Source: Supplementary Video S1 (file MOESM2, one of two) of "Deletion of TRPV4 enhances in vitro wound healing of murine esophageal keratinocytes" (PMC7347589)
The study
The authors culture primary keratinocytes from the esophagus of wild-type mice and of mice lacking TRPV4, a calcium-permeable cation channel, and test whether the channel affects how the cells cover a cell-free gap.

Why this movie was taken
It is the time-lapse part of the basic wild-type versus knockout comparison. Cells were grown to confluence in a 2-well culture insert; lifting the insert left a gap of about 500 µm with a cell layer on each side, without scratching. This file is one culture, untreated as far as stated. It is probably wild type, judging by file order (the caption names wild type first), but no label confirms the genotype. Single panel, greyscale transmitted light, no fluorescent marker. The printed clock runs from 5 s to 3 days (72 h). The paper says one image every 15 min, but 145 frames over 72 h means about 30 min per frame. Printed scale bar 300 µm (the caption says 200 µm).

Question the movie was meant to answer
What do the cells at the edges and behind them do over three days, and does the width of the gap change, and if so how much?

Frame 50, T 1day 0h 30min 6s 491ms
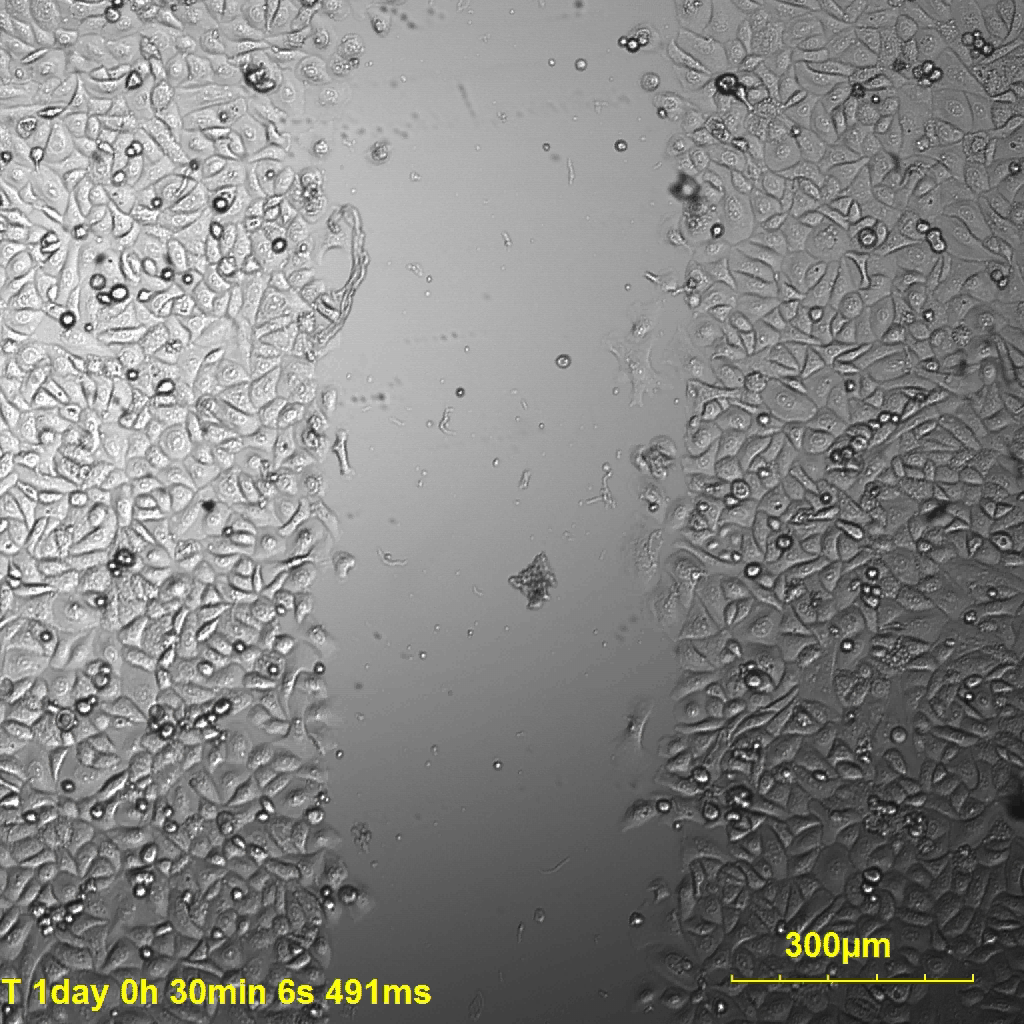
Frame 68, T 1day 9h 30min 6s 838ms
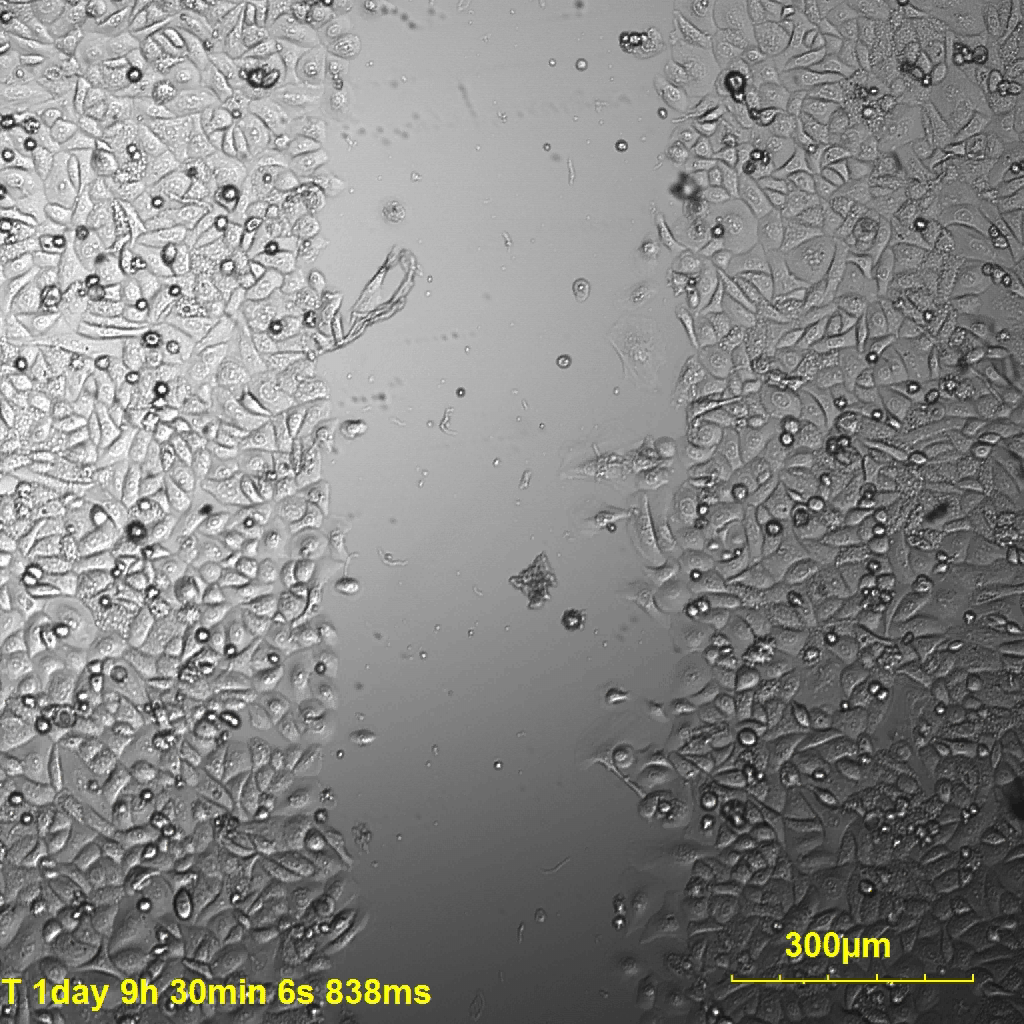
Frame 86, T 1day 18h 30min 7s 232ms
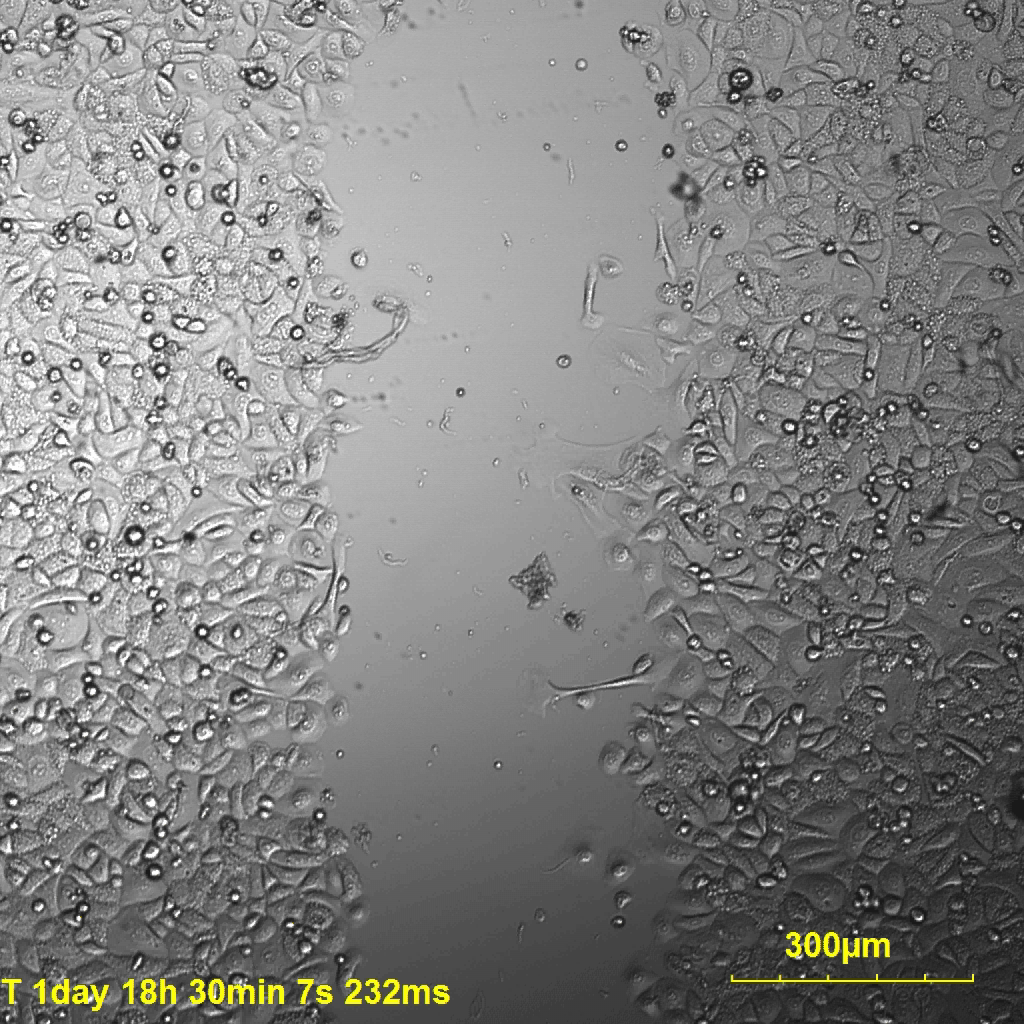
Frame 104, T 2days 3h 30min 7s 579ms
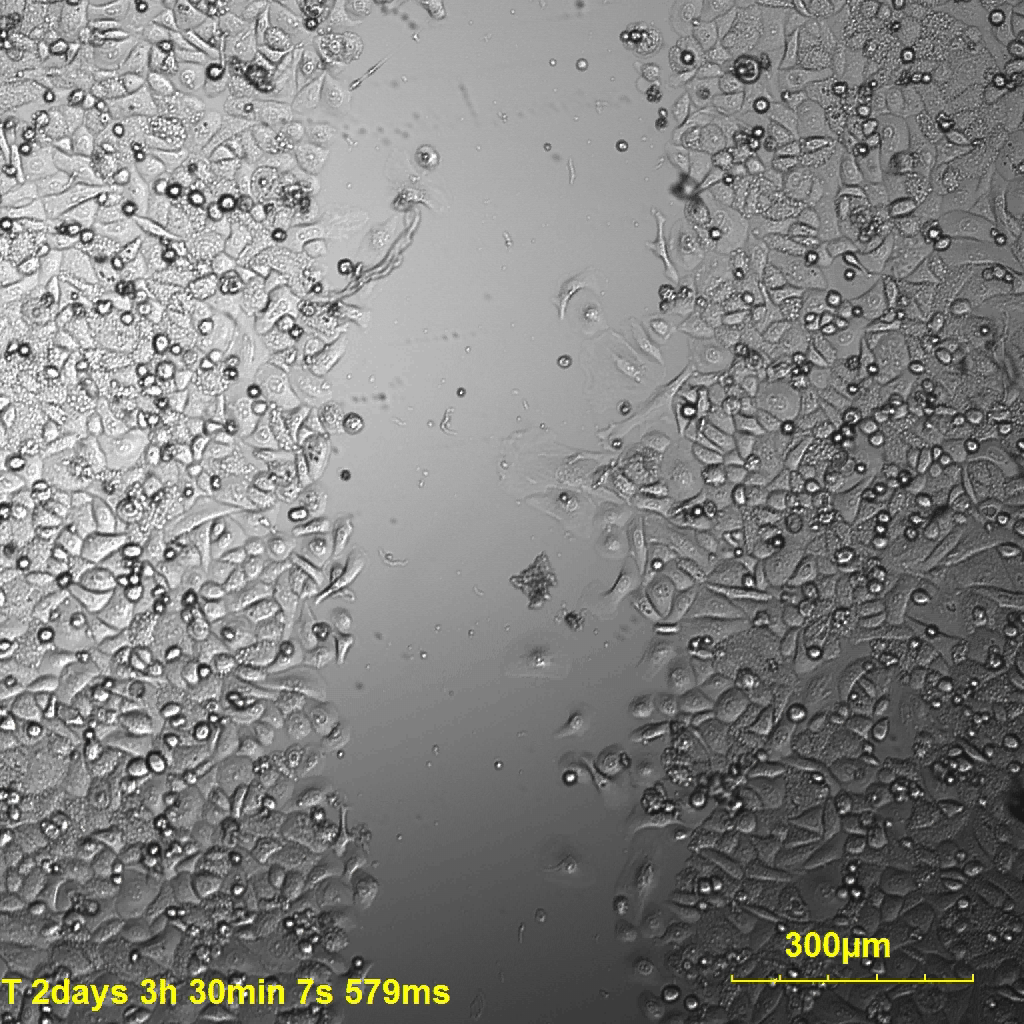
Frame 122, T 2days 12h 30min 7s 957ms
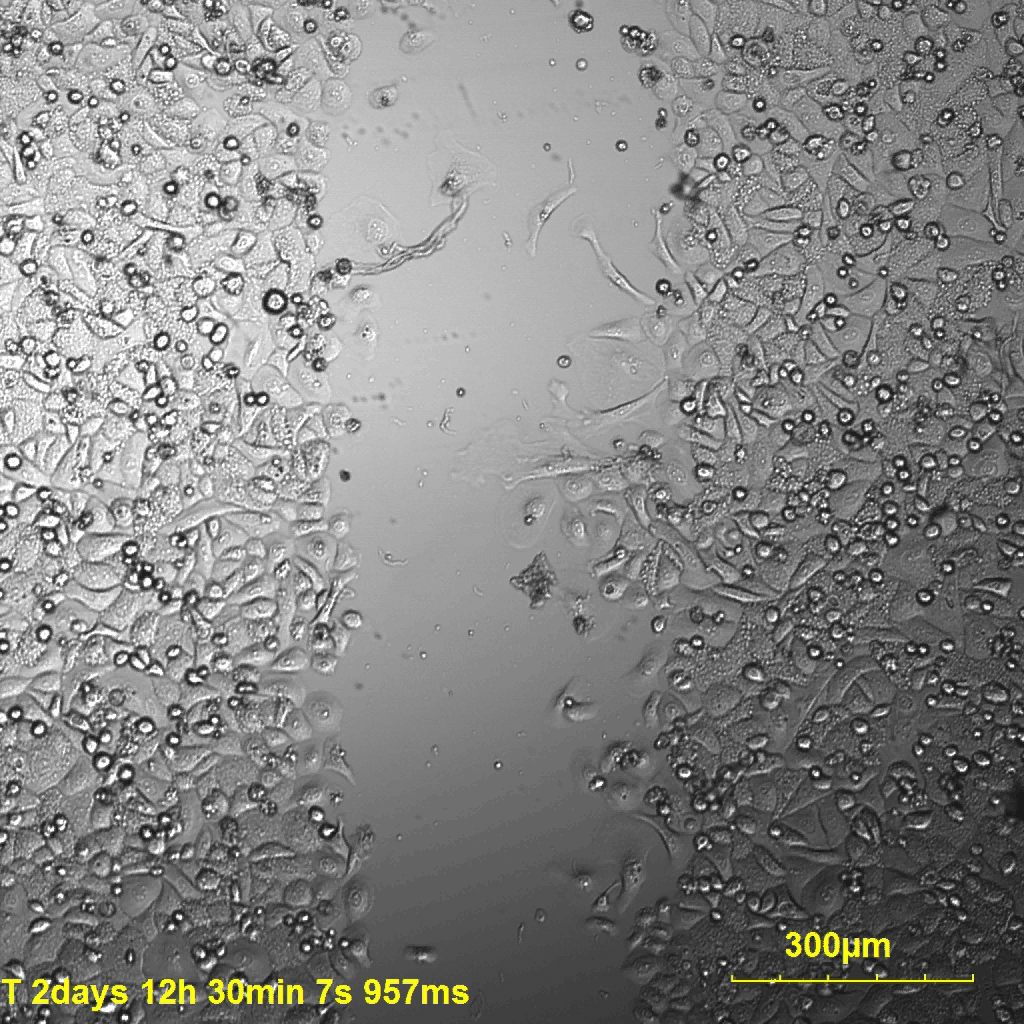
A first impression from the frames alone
Round refractile cells accumulate on both sheets while the gap stays open. The frames show round, bright-rimmed cells becoming far more numerous from about day 1 to day 3 (the summary estimates threefold by 60 h). Doublets that flatten account for only some of them. If division output goes upward into shed or suprabasal cells, or into death, then proliferation adds no outward area, which would explain busy division beside slow closure. The companion culture reportedly shows the same increase, so it is probably a culture property and not the sole reason this gap persists. Death, mitosis and shedding cannot be told apart in transmitted light.

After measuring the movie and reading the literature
Long-lived rounded cells pile up on keratinocyte sheets
Over three days, shiny round cells on one mouse gullet cell sheet culture become about five times more numerous; in a hand-checked sample 22 of 32 stayed round for at least two hours and none was seen to divide and flatten, and a similar rise occurs in a second culture that closes its gap.

What cannot be tested here: no death, DNA or differentiation marker and no depth series exists, so the fate and height of the round cells remain open, and so does the proposed link from upward loss to a slow gap.

What is seen. Round, shiny cells on the two sheets rise from 71 to 379 in 72 h, 4.3-fold by 60 h. Blur, a stricter threshold, brightness normalisation, drift and repeated frames do not explain it. The observation is confirmed, larger and earlier than described, with a gradient away from the gap rather than a distinct band.

Most are not ordinary dividing cells. Division here is brief: about 10 of 14 sampled transient events ball up, split and flatten within about 1.5 h. Of 32 randomly drawn round cells at 48 and 60 h, 22 stay round for 2 h or more, 9 are unclear, 1 passes through, and none clearly divides and respreads (by eye, unblinded). Automated tracking agrees: 58% still matched after 4 h against 12% by chance, and 176 of the 198 round cells added from 24 to 60 h belong to tracks of at least 4 h. Against this, short-lived rounds also rise, 25 to 53 by 48 h, so division may add a minority.

Where they come from is less clear. In about 10 of 40 sampled track starts a flat or granular, blebbing cell contracts to a ball in place; the others were already round, clustered or drifted in. Delamination, differentiation or death is the likely source, but drift from elsewhere may be large.

The mechanistic step is not supported as stated. Sampled daughters first rejoin the flat layer, and nobody has followed them to a later round state. The one companion movie shows about a 4-fold rise with an undercounting detector and still fills its gap. A pile-up is therefore not sufficient for an open gap; a contribution is untested.

The paper does not discuss these cells, though Fig S3 shows them increasing and S1 and S5 show some in both genotypes. Nearest opened work is delamination in embryonic skin (PMC8163813). Only the count and persistence in this assay are new.

One lead: the paper counts any dark area as G2/M, and round cells look dark. But WT G2/M falls from 0 to 24 h and is flat from 48 to 72 h while round cells rise throughout. I give that reading 0.2.

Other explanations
(1) Mitoses or mitotic arrest: against, 0 of 32 sampled rounds clearly divide. For: rounds in tracks of at most 1.5 h do rise, 25 at 24 h to 53 at 48 h, then 35 at 60 h, so dividing cells may add a minority; prolonged arrest cannot be excluded without a DNA label. 0.07 as main cause.
(2) Focus or contrast drift: against, blur leaves the fold change, brightness flat, some cells seen rounding. 0.03.
(3) Loose cells or debris drifting in and settling: for, most sampled track starts do not show rounding in place, and some objects visibly move in (a check second sheet row 6). Not measured; could be a large part of the accumulation. 0.15 as main source. 
(4) Death rather than differentiation: blebbing onset fits. Round cells are also common in the paper's separately stained, non-time-lapse cultures, so imaging light is not required. The calcein image of a KO culture at 72 h has many small bright dots, and small round cells at 24 h are keratin-14 positive with a compact nucleus; both hint that some are intact keratinocytes, but cell identity with the movie's round cells is not shown. Undecided.
(5) Upward loss keeps this gap open: the closing companion is against it as sole cause; a contribution to speed is untested. 0.15.

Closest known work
PMC7347589 (opened): Fig S3 shows the same pile-up in fixed-time images; not counted, mentioned or given a fate. 
PMC8163813 (opened at matching passages), nearest on mechanism: time-lapse of embryonic mouse skin shows basal cells delaminating, stratification uncoupled from division orientation. Different tissue, no gap, no persistent round cells on a culture. 
PMC10935907 (opened at matching passages): live imaging of primary human keratinocyte colonies that expand or terminally differentiate; no fate of round cells, no gap. 
Abstract openings only: PMC4069014 (detachment drives differentiation), PMC7080751 (esophagus cells shed and replaced). 
Left as new: only the count and persistence of round cells in this gap assay. Rounded cells shed onto confluent keratinocyte cultures are established knowledge.

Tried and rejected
Loose detector marked domed flat cells; replaced. Energy detector on both movies responds to granular texture; not used for counts. Parallel run printed nothing; rerun. Comparing absolute round-cell density between movies: rejected, optics and detectors differ. Distinct dense band behind the margin: only a gradient. 'Loss of flat cells is comparable to division' and 'the companion piles up just as strongly': both withdrawn from my first version, because only about 10 of 40 onsets show rounding in place and because the detectors differ. Claim of falling division: depends on the filter, not kept. Dye literature search: nothing relevant.

